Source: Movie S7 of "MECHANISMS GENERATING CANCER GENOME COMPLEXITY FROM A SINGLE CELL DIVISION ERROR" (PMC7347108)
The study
The authors induce chromosome bridges (DNA strands joining two daughter nuclei after division) in cultured human cells, follow the bridges and their broken remnants by live imaging, and sequence single cells to see what happens to the DNA.

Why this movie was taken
To follow a cell carrying the stub of a broken bridge over time, including its passage into mitosis. The line is most likely RPE-1 (human, telomerase-immortalized), but the caption does not say; nor does it give the bridge-induction method. Three panels: left, merge; middle, GFP-RPA2 alone (panel label W1-488; green in merge); right, SNAP-BAF alone (W1-640; red in merge). RPA2 is part of a protein that binds single-stranded DNA, used here as a live reporter of DNA replication. SNAP-BAF labels the broken bridge stub. Spinning disk confocal, 40x objective. Printed clock in minutes, 0 to 204, 42 frames (about 5 min apart on average). No scale bar is visible in the frames supplied.

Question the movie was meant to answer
Does the GFP-RPA2 signal change during filming, and if so when in the cell cycle and where relative to the SNAP-BAF-labelled stub?

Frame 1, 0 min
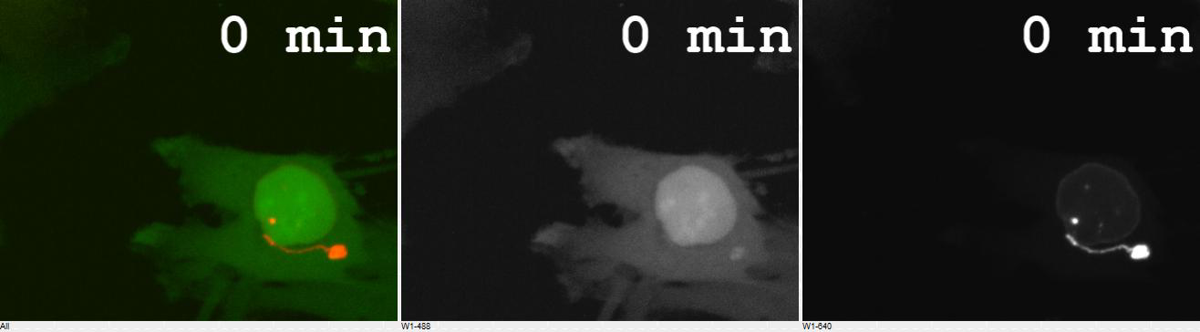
This cell is in interphase and carries the remnant of a chromosome bridge, chromatin that once joined its nucleus to its sister's and has since broken. BAF binds double-stranded DNA and helps rebuild the nuclear envelope after mitosis. In other work it also accumulates strongly on DNA exposed to cytoplasm when that envelope ruptures. Here SNAP-BAF faintly outlines an intact nuclear rim but loads heavily on the stub, a thin thread running from the nuclear edge through the cytoplasm to a compact terminal mass. The stub's DNA is therefore probably poorly enclosed, with much of it collapsed at the free end.

RPA coats single-stranded DNA as it is exposed during replication or repair. GFP-RPA2 fills the nucleus with only a few slightly brighter patches, so most of it is probably an unbound, imported pool. These patches cannot by themselves distinguish S phase from G2. The thread shows no clear RPA2 enrichment. The terminal mass already carries an uneven RPA2 signal, on average modest but at its brightest point more than halfway from the cytoplasmic to the nuclear level. That could be RPA on some single-stranded DNA, or RPA2 retained in a partly enclosed compartment.

The experiment asks whether the stub gains RPA2, the sign of new single-stranded DNA and possibly of replication, and whether this happens in interphase or as the cell enters mitosis.

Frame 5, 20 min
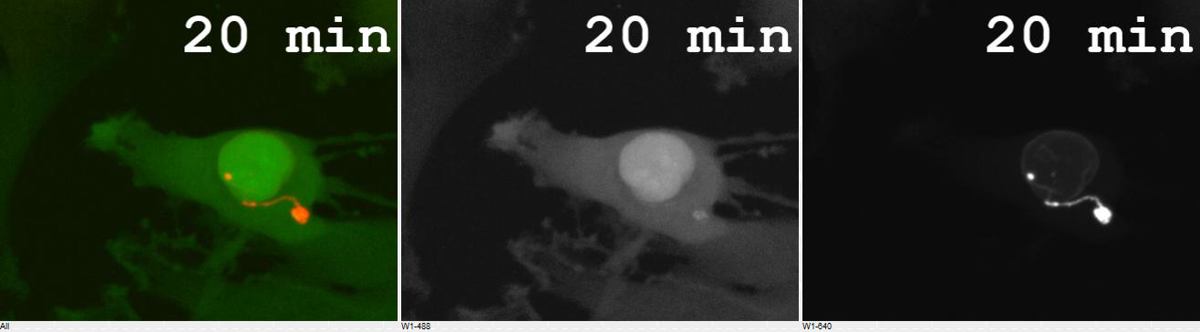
The cell remains in interphase while its body reshapes around the nucleus. The cytoplasmic margin nearest the stub pulls in, leaving thin strands attached to the substrate, and the nucleus shifts toward the long protrusion and becomes somewhat rounder with a slightly smaller profile. This may be ordinary migration or reduced spreading before mitosis; the continuous BAF rim and nuclear GFP-RPA2 show that the envelope still holds.

The stub travels with the nucleus, its thread bending near the terminal mass without visibly breaking. Its near end slides along the nuclear edge, away from a separate BAF focus over the nucleus, so the two are not rigidly linked. That focus could be a patch of envelope repair or BAF-coated DNA.

RPA2 does not accumulate on the thread, and the terminal mass keeps its weak signal. The nuclear RPA2 patches look less distinct, but a small focus change could explain that. So far there is no sign of new single-stranded DNA on the stub.

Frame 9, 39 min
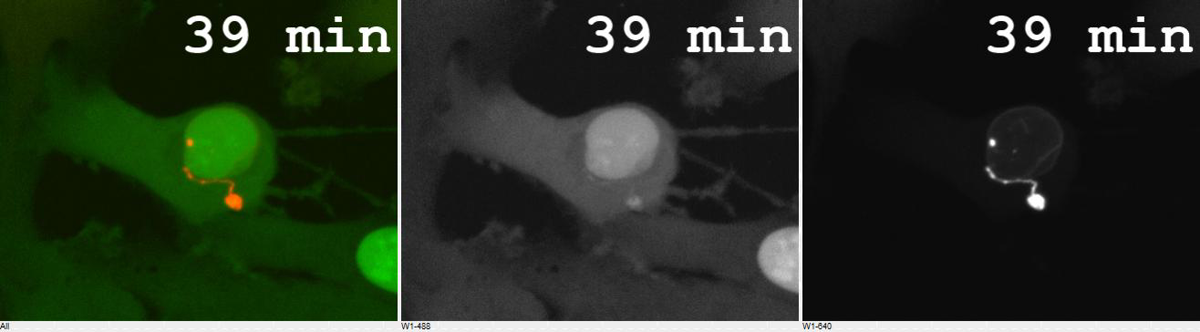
The cell is still in interphase and is now clearly migrating. Its long protrusion widens into a broad, spread front, while the margin on the stub side retracts, leaving thin fibres attached to the substrate. The nucleus follows the front. This favours migration over the pre-mitotic rounding suggested earlier. The nucleus also flattens on one side at about 24–29 min, then rounds up again by 39 min, probably under changing cytoskeletal load, with its BAF rim and nuclear GFP-RPA2 retained.

The stub is carried along without visibly breaking. Its near end, its terminal mass and the separate BAF focus all swing the same way around the nucleus, by roughly 25–40°, so the nucleus has probably rotated, taking the stub with it. The mass now lies more directly behind the nucleus.

RPA2 remains undetectable on the thread. On the mass it rises modestly after 20 min, while the nuclear level stays constant. This could be slow gain of RPA on single-stranded DNA or import into a partly enclosed compartment, but the mass is also becoming slightly smaller, so crowding of the same RPA2 could contribute. The neighbour entering view has brighter nuclear RPA2, which may only reflect higher expression.

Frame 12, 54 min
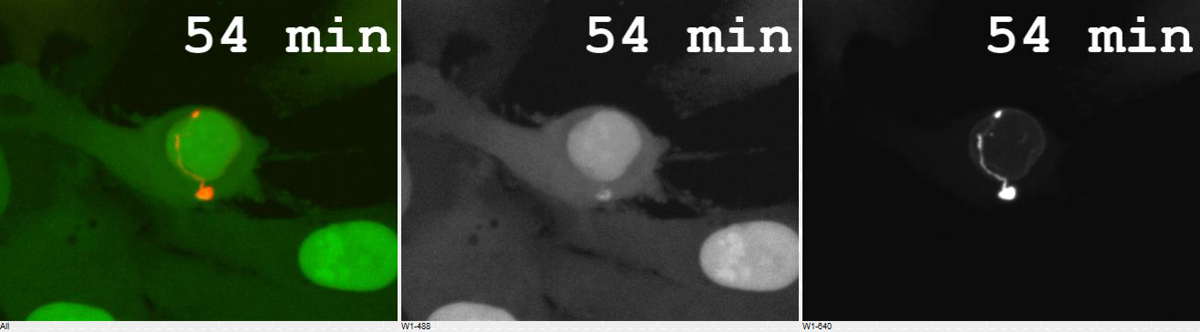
The cell is still in interphase, but it is now drawing in at both ends. The broad front thins to a narrow process, while the rear fibres shorten and the margin there becomes ruffled around a compact body. Persistent migration, which I favoured at 39 min, is therefore less certain: the cell could be changing direction or losing adhesion ahead of mitosis. The nucleus indents on its rear side at 44–50 min and has largely rounded out by 54 min. This is probably a passing load from the cytoskeleton, since the BAF rim follows the dent and RPA2 stays nuclear.

The nucleus keeps rotating in the same direction, and its RPA2 pattern turns along with the BAF focus, so the whole nucleus is turning. The focus and the thread's near end swing well around its edge while the terminal mass lags, so the thread comes to lie along the nuclear margin. A faint BAF line runs from the near end toward the focus at 54 min, so a fine strand or envelope fold may link them. The nucleus may be winding in a stub whose free end meets resistance in the cytoplasm.

RPA2 at the brightest point of the mass climbs steadily and matches the average nuclear level by 54 min, although the mass is also shrinking. The stretch of thread outside the nucleus remains unmarked. The mass may therefore be slowly accumulating RPA2 in interphase, as bound protein or as a trapped pool, without showing replication.

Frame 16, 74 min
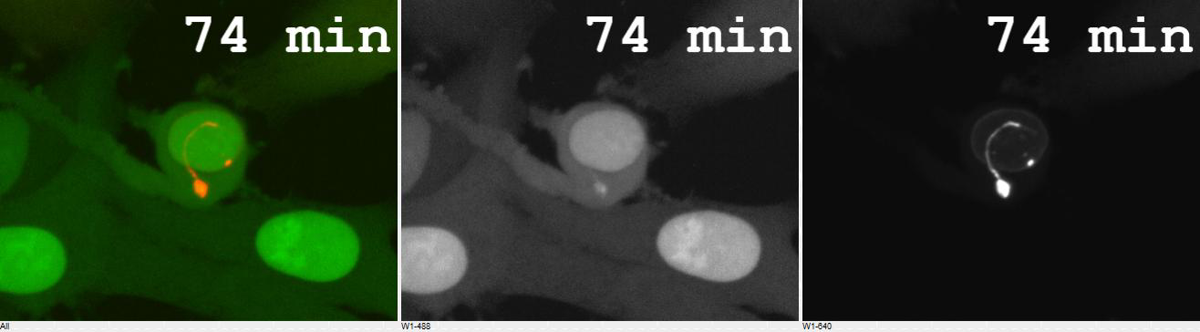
The cell is still in interphase but is rounding up. The rear fibres withdraw, the margin smooths around a compact body, and the former front shrinks to a narrow process. This shifts the balance from migration toward loss of adhesion, possibly ahead of mitosis. However, the BAF rim persists and RPA2 stays nuclear, so the envelope has not broken down. The nucleus indents again on its rear side at 59 min, recovers by 64 min and is a smooth oval by 74 min, which fits another passing load as the cell contracts.

Nuclear rotation speeds up after 59 min: the BAF focus swings about 135° in 15 min, from the pole opposite the terminal mass to the side and partway back toward it. The mass hardly follows, while the thread is drawn into a long arc within the nuclear outline. This supports winding of the stub over the nucleus, though whether it lies on the surface or in a fold is unclear.

RPA2 at the brightest point of the mass now exceeds the average nuclear level, by about a fifth from 64 min, then levels off. That is hard to explain by equal import alone, so some RPA2 is probably bound or concentrated there. The mass is more compact than at the start, however, and the thread stays unmarked, so contraction and winding cannot be said to have exposed new single-stranded DNA.

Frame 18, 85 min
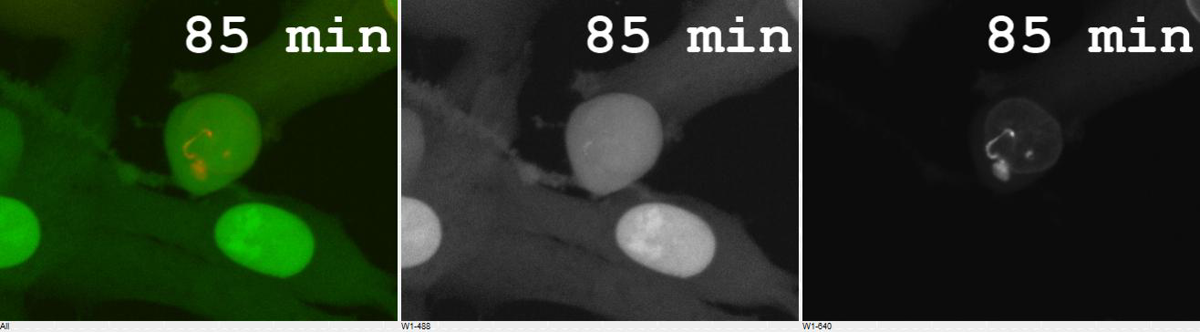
The cell has entered mitosis. At 79 min the nucleus still holds its RPA2 and has turned further, bringing the BAF focus next to the terminal mass. By 85 min its barrier has failed and GFP-RPA2 mixes almost evenly through the rounded cell. A rupture could also release RPA2, but rounding and the absence of a new BAF burst favour mitotic breakdown. A faint BAF rim remains, so loss of the barrier comes before the envelope is fully dismantled.

BAF dims on the stub, its mass and the separate focus. In other work, mitotic phosphorylation by VRK1 kinases loosens BAF from DNA (PMC8053085), which probably happens here, although defocus may add to the mass's blur. The thread shortens and kinks.

The mass loses nearly all of the RPA2 excess it had built up in interphase as the barrier fails. Release of a partly enclosed pool would explain this better than stable binding to single-stranded DNA, but the mass is blurred in this frame and defocus may exaggerate the loss. Meanwhile, a small RPA2 streak appears on the kinked thread near the mass. This could be the first new single-stranded DNA on the stub, but one faint frame needs confirmation.

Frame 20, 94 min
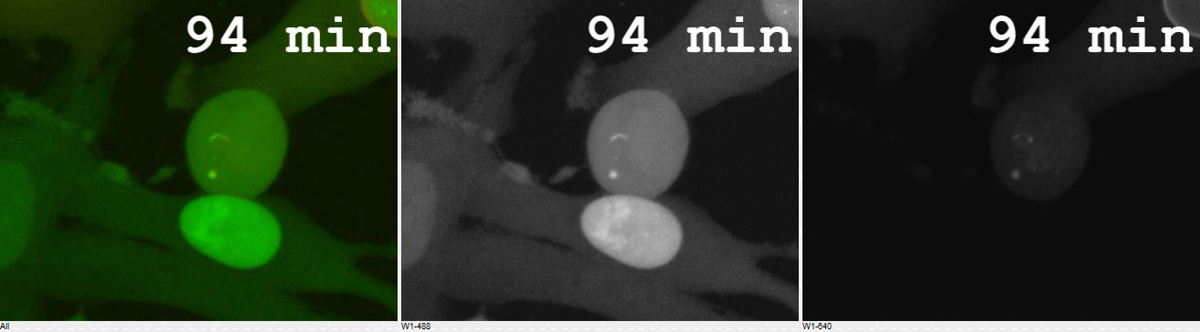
The stub now gains RPA2 during early mitosis, confirming the streak suspected at 85 min. By 89 min GFP-RPA2 marks an arc of the thread and a focus at the former terminal mass. Both persist at 94 min, when the focus is sharper and brighter, while no comparable signal appears in the main chromosome region. The stub therefore probably carries much more RPA-bound single-stranded DNA than the rest of the genome.

The BAF rim breaks into a mottled pattern by 89 min and then fades, consistent with envelope disassembly. BAF also falls sharply on the stub, and its mass shrinks to the compact focus, so BAF loss and mitotic compaction may both contribute.

Mitotic kinase activity may be starting delayed replication of a stub left incompletely copied in interphase. Alternatively, released RPA may be reaching single-stranded DNA that already existed, or nucleases may be resecting broken ends. The timing links the rise to mitotic entry, but RPA2 alone cannot show DNA synthesis.

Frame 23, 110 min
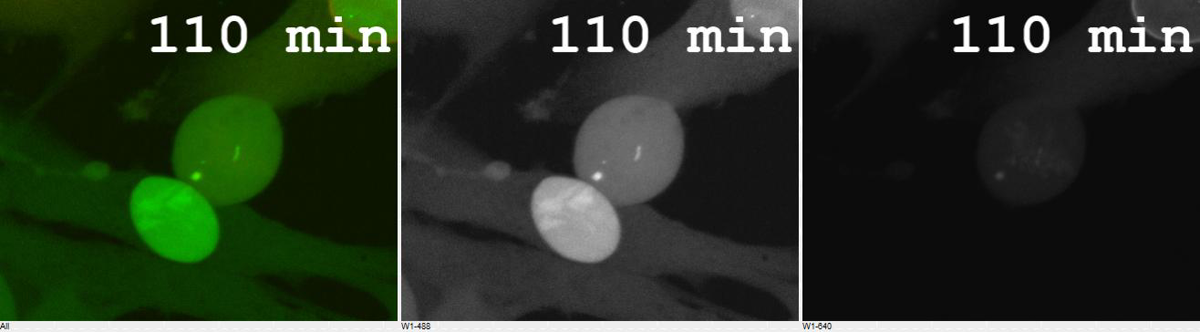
The cell stays in mitosis without entering anaphase, and RPA2 remains selectively loaded on the stub about 25 min after the nuclear barrier failed. The former terminal mass becomes a larger, brighter RPA2 focus while its BAF signal does not rise, so compaction or sharper focus alone is a less likely cause. Released RPA2 should have mixed within minutes, so this slower gain favours continuing exposure of single-stranded DNA, by replication or end resection, over mere access to old sites.

The stub's parts now move differently. The RPA2-marked arc shortens into a kinked pair of spots, then a short rod, and crosses toward the middle of the cell, probably carried by an attached chromosome under spindle forces. The terminal focus stays near the periphery, with a tiny RPA2 spot keeping a near-constant distance from it. The stub may be folded, stretched or fragmented, since BAF is too faint to show whether the pieces remain connected.

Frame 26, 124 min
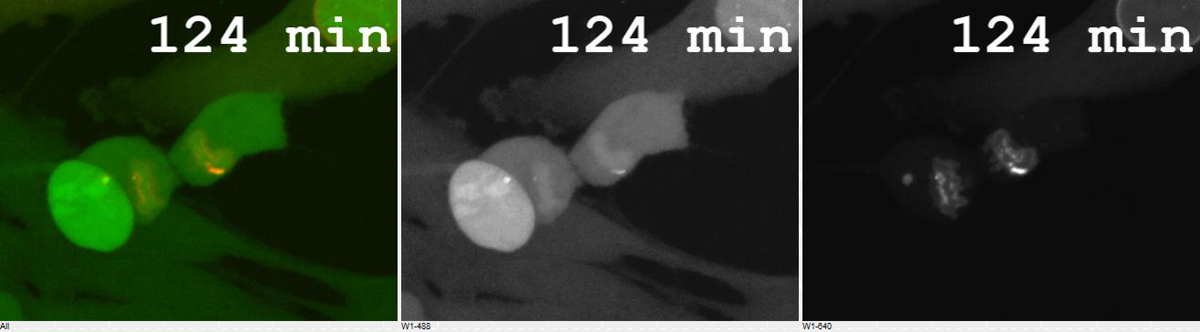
The cell completes anaphase and divides its stub DNA unequally. By 114 min it has elongated, with two faint BAF-marked chromosome masses moving apart and the RPA2-marked rod still lying between them. By 119 min a furrow separates the daughters. BAF then reloads strongly on both masses, probably as phosphatases reverse its mitotic phosphorylation and envelope rebuilding begins. By 124 min diffuse RPA2 gathers around both masses, so nuclear import is probably resuming. This general rise is not evidence of new single-stranded DNA.

The rod goes to the daughter farther from the neighbour's nucleus and joins the edge of its chromatin, where BAF becomes especially intense by 124 min. The terminal focus enters the other daughter but stays apart from its main chromatin, carrying its own BAF, and could form a micronucleus. The tiny RPA2 spot enters this daughter too, but moves away from the focus to the pole-facing edge of the main chromatin by 124 min, so a small stub piece may have been drawn in there. No BAF thread visibly joins the pieces, favouring fragmentation or separated sister copies over a folded stub.

All three pieces keep RPA2 through division, so single-stranded DNA probably persists. The focus overlies the neighbour's bright nucleus from 119 min, so its brightness cannot be judged there.

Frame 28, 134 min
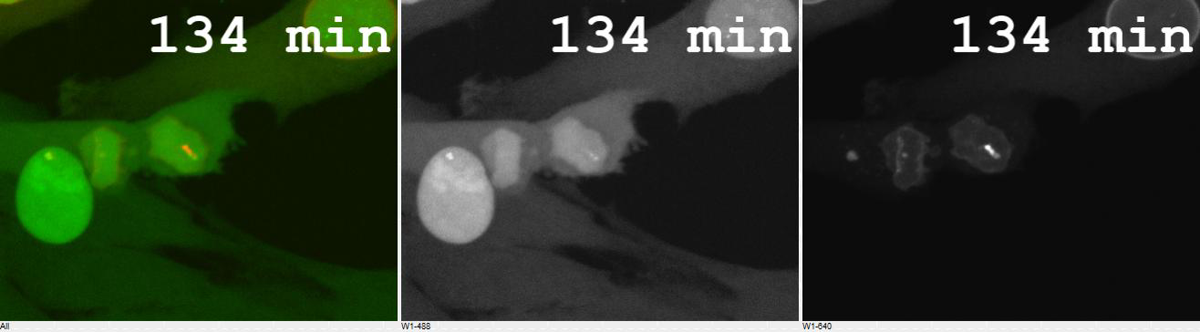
The daughters are leaving mitosis and rebuilding import-competent nuclei. Diffuse GFP-RPA2 rises steadily within both chromatin masses, while BAF fades from most of the central chromatin and forms a continuous, lobed rim as the nuclei swell. The daughter nearer the neighbour's nucleus keeps a BAF line along its chromatin and, by 134 min, a separate BAF dot beside it. From 129 min a small round body with faint BAF and slightly more RPA2 than the cytoplasm lies between the daughters, close to this nucleus, and is probably a small micronucleus. Both cells also begin to respread.

The BAF-bright rod now overlaps its daughter's nucleus in projection, so it may be incorporated or may simply lie above or below. Its RPA2 streak breaks into small spots with less contrast. Some single-stranded DNA may be filled in, but rising nuclear RPA2 also masks it.

The terminal focus keeps BAF and RPA2 and drifts farther from its daughter's main nucleus, favouring a separate micronucleus. It overlies the neighbour's nucleus but moves relative to it, so it probably lies in the daughter's spreading cytoplasm. That overlap makes its brightness unreliable. RPA2 therefore outlasts mitosis on the stub, without evidence of a further gain.

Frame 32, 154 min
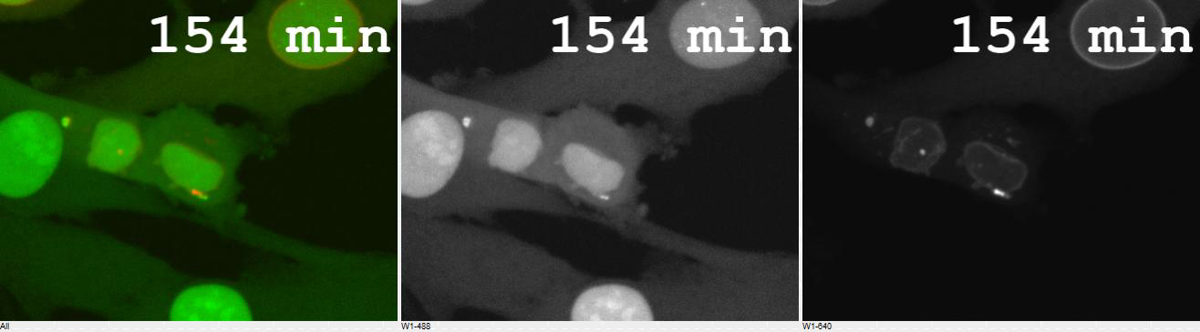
The daughters are entering G1. Their nuclei swell, smooth and import more GFP-RPA2, while BAF settles into thinner rims. The BAF line in the daughter nearer the neighbour's nucleus shortens and fades, perhaps an envelope crease opening out. The separate BAF dot persists inside its outline with little matching RPA2. It could be an envelope fold, or the small stub piece that joined this chromatin in anaphase and now lies in or on the nucleus.

The rod moves to its nucleus's margin by 144 min and lies just outside the BAF rim by 149–154 min, so it has probably not been incorporated and only overlapped the nucleus at 134 min. Its strong BAF suggests cytoplasm-exposed or poorly enclosed DNA. RPA2 remains as a streak partly offset from the BAF, so different DNA segments may carry each protein.

The terminal focus clears the neighbour's nucleus and is plainly RPA2-bright against cytoplasm, about as strong as just before division, with BAF concentrated to one side. Single-stranded DNA probably persists here about 40 min after anaphase, although import into a micronucleus could contribute. Both large stub pieces thus remain separate from the main nuclei after division.

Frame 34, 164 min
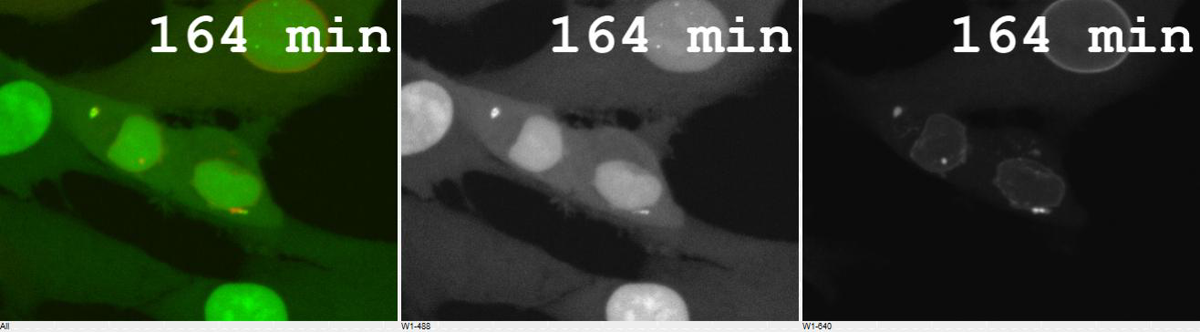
The daughters continue through early G1 and shift together away from the neighbour's nucleus, while the far daughter's ragged margin smooths into a pointed edge as it respreads. Both nuclei keep BAF rims and a fairly even GFP-RPA2 pool, so envelope integrity and import are holding. The nucleus nearer the neighbour flattens on the side facing the terminal focus, probably under cytoskeletal load, and its BAF dot moves from near the centre toward the opposite margin, which suggests nuclear rolling.

The terminal focus travels with this daughter at a near-constant distance, supporting its place in that cytoplasm. RPA2 stays bright there, with BAF only partly overlapping. The rod stays beside its nucleus; by 164 min its BAF looks more beaded and its RPA2 streak thinner and longer, so the chromatin may be unfolding or turning.

RPA2 thus persists on both stub pieces about 50 min after anaphase, without a clear further rise. Single-stranded DNA probably remains unrepaired, although trapped RPA2 could contribute to the focus.

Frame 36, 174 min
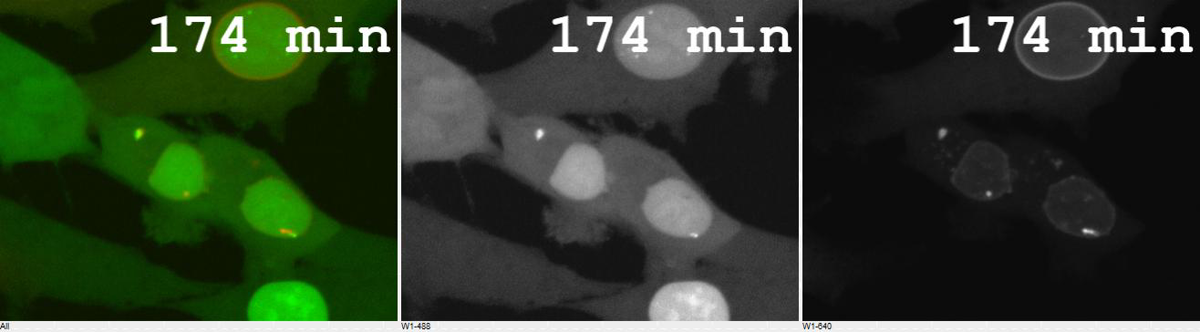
The daughters keep respreading in early G1: a ruffled lamella grows from the side of the pair, and both nuclei round out with BAF rims and even nuclear GFP-RPA2. The BAF dot in the daughter nearer the neighbour now sits at its nuclear margin, as rolling would predict.

The rod, just outside its nucleus at 164 min, overlaps the nuclear edge again by 174 min. The nucleus has probably spread or rolled over it, so enclosure remains unproven. Its RPA2 streak shortens to a compact spot at one end of the BAF-bright rod, through turning, compaction or partial loss of RPA. The terminal focus stays RPA2-bright about 60 min after anaphase.

The neighbour provides a useful comparison. Its nucleus is deeply lobed at 169 min, then its RPA2 disperses through a rounded body with retraction fibres by 174 min, so it has probably entered mitosis. No bright RPA2 focus appears in its visible part, supporting a stub-specific response, although much of this cell lies out of view.

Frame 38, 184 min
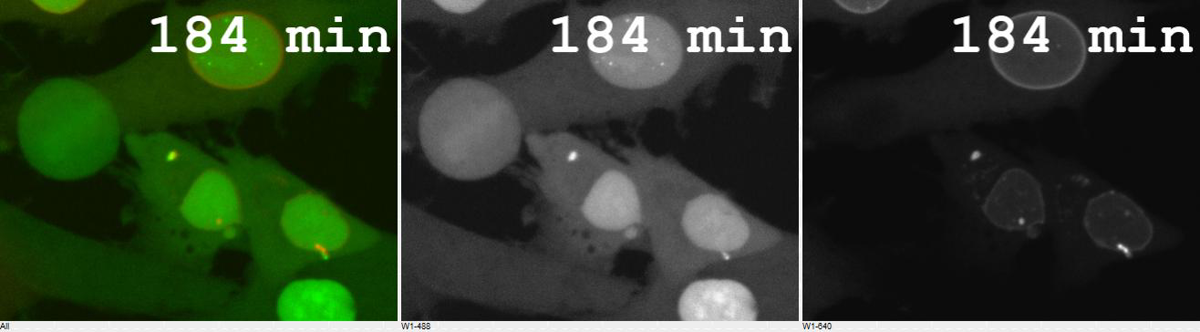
The daughters continue early G1 with import-competent nuclei, and both stub pieces keep RPA2 about 70 min after anaphase. In the far daughter, the rod now projects across the nuclear edge, with BAF along the segment at the rim and RPA2 concentrated at the outer tip. The streak lengthens again from the compact spot at 174 min, so turning explains that shortening better than RPA loss. The exposed tip probably still carries single-stranded DNA, outside the main nucleus. The terminal focus stays bright and separate.

The other daughter shows a small round body against its nucleus, with RPA2 between nuclear and cytoplasmic levels and its own faint BAF outline. It is probably a small micronucleus with weaker import, although a nuclear bleb is not excluded. It already bulged beside the nucleus at 174 min and may be the body seen between the daughters at 129–134 min, though it could not be followed continuously.

The neighbour is now a smooth sphere, wholly in view, with diffuse RPA2 and no bright focus. This strengthens its mitotic reading and the stub-specific response, although another interphase nucleus shows small RPA2 foci.

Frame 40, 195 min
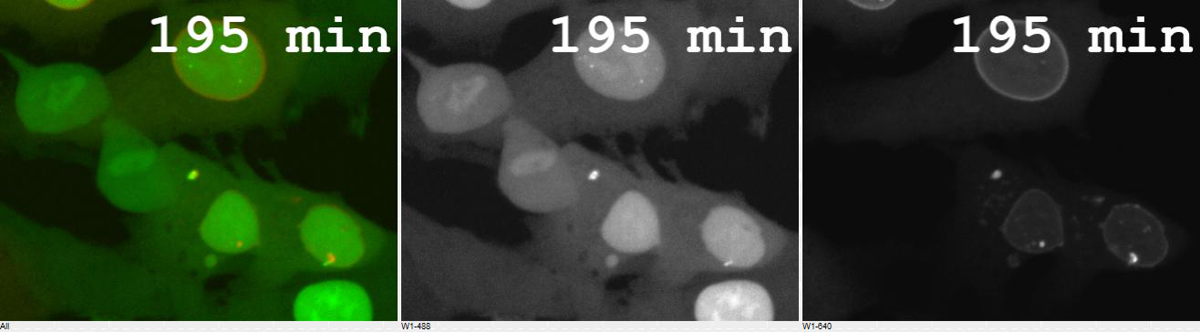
The neighbour completes anaphase and supplies the missing comparison: it furrows by 190 min and has two daughters by 195 min, with diffuse RPA2 returning to both chromatin masses but no bright focus. This confirms its mitosis and further supports a stub-specific RPA2 response. It furrows 10–21 min after its RPA2 dispersed, whereas the stub-bearing cell took 25–35 min to visible anaphase. The stub may therefore have delayed anaphase, though this is one comparison. The neighbour's chromatin masses show no visible BAF reloading, so it probably expresses little SNAP-BAF, and an unlabelled stub could be missed.

The small round body leaves its G1 nucleus and lies clear in the cytoplasm by 195 min, favouring a micronucleus over a bleb. Its modest, even RPA2 contrasts with the terminal focus, which stays bright about 80 min after anaphase, so import alone poorly explains that focus.

The far daughter's rod folds back over the nuclear edge, its BAF compacting into a hook and its RPA2 into a short, weaker-contrast streak, perhaps through turning or partial RPA loss.

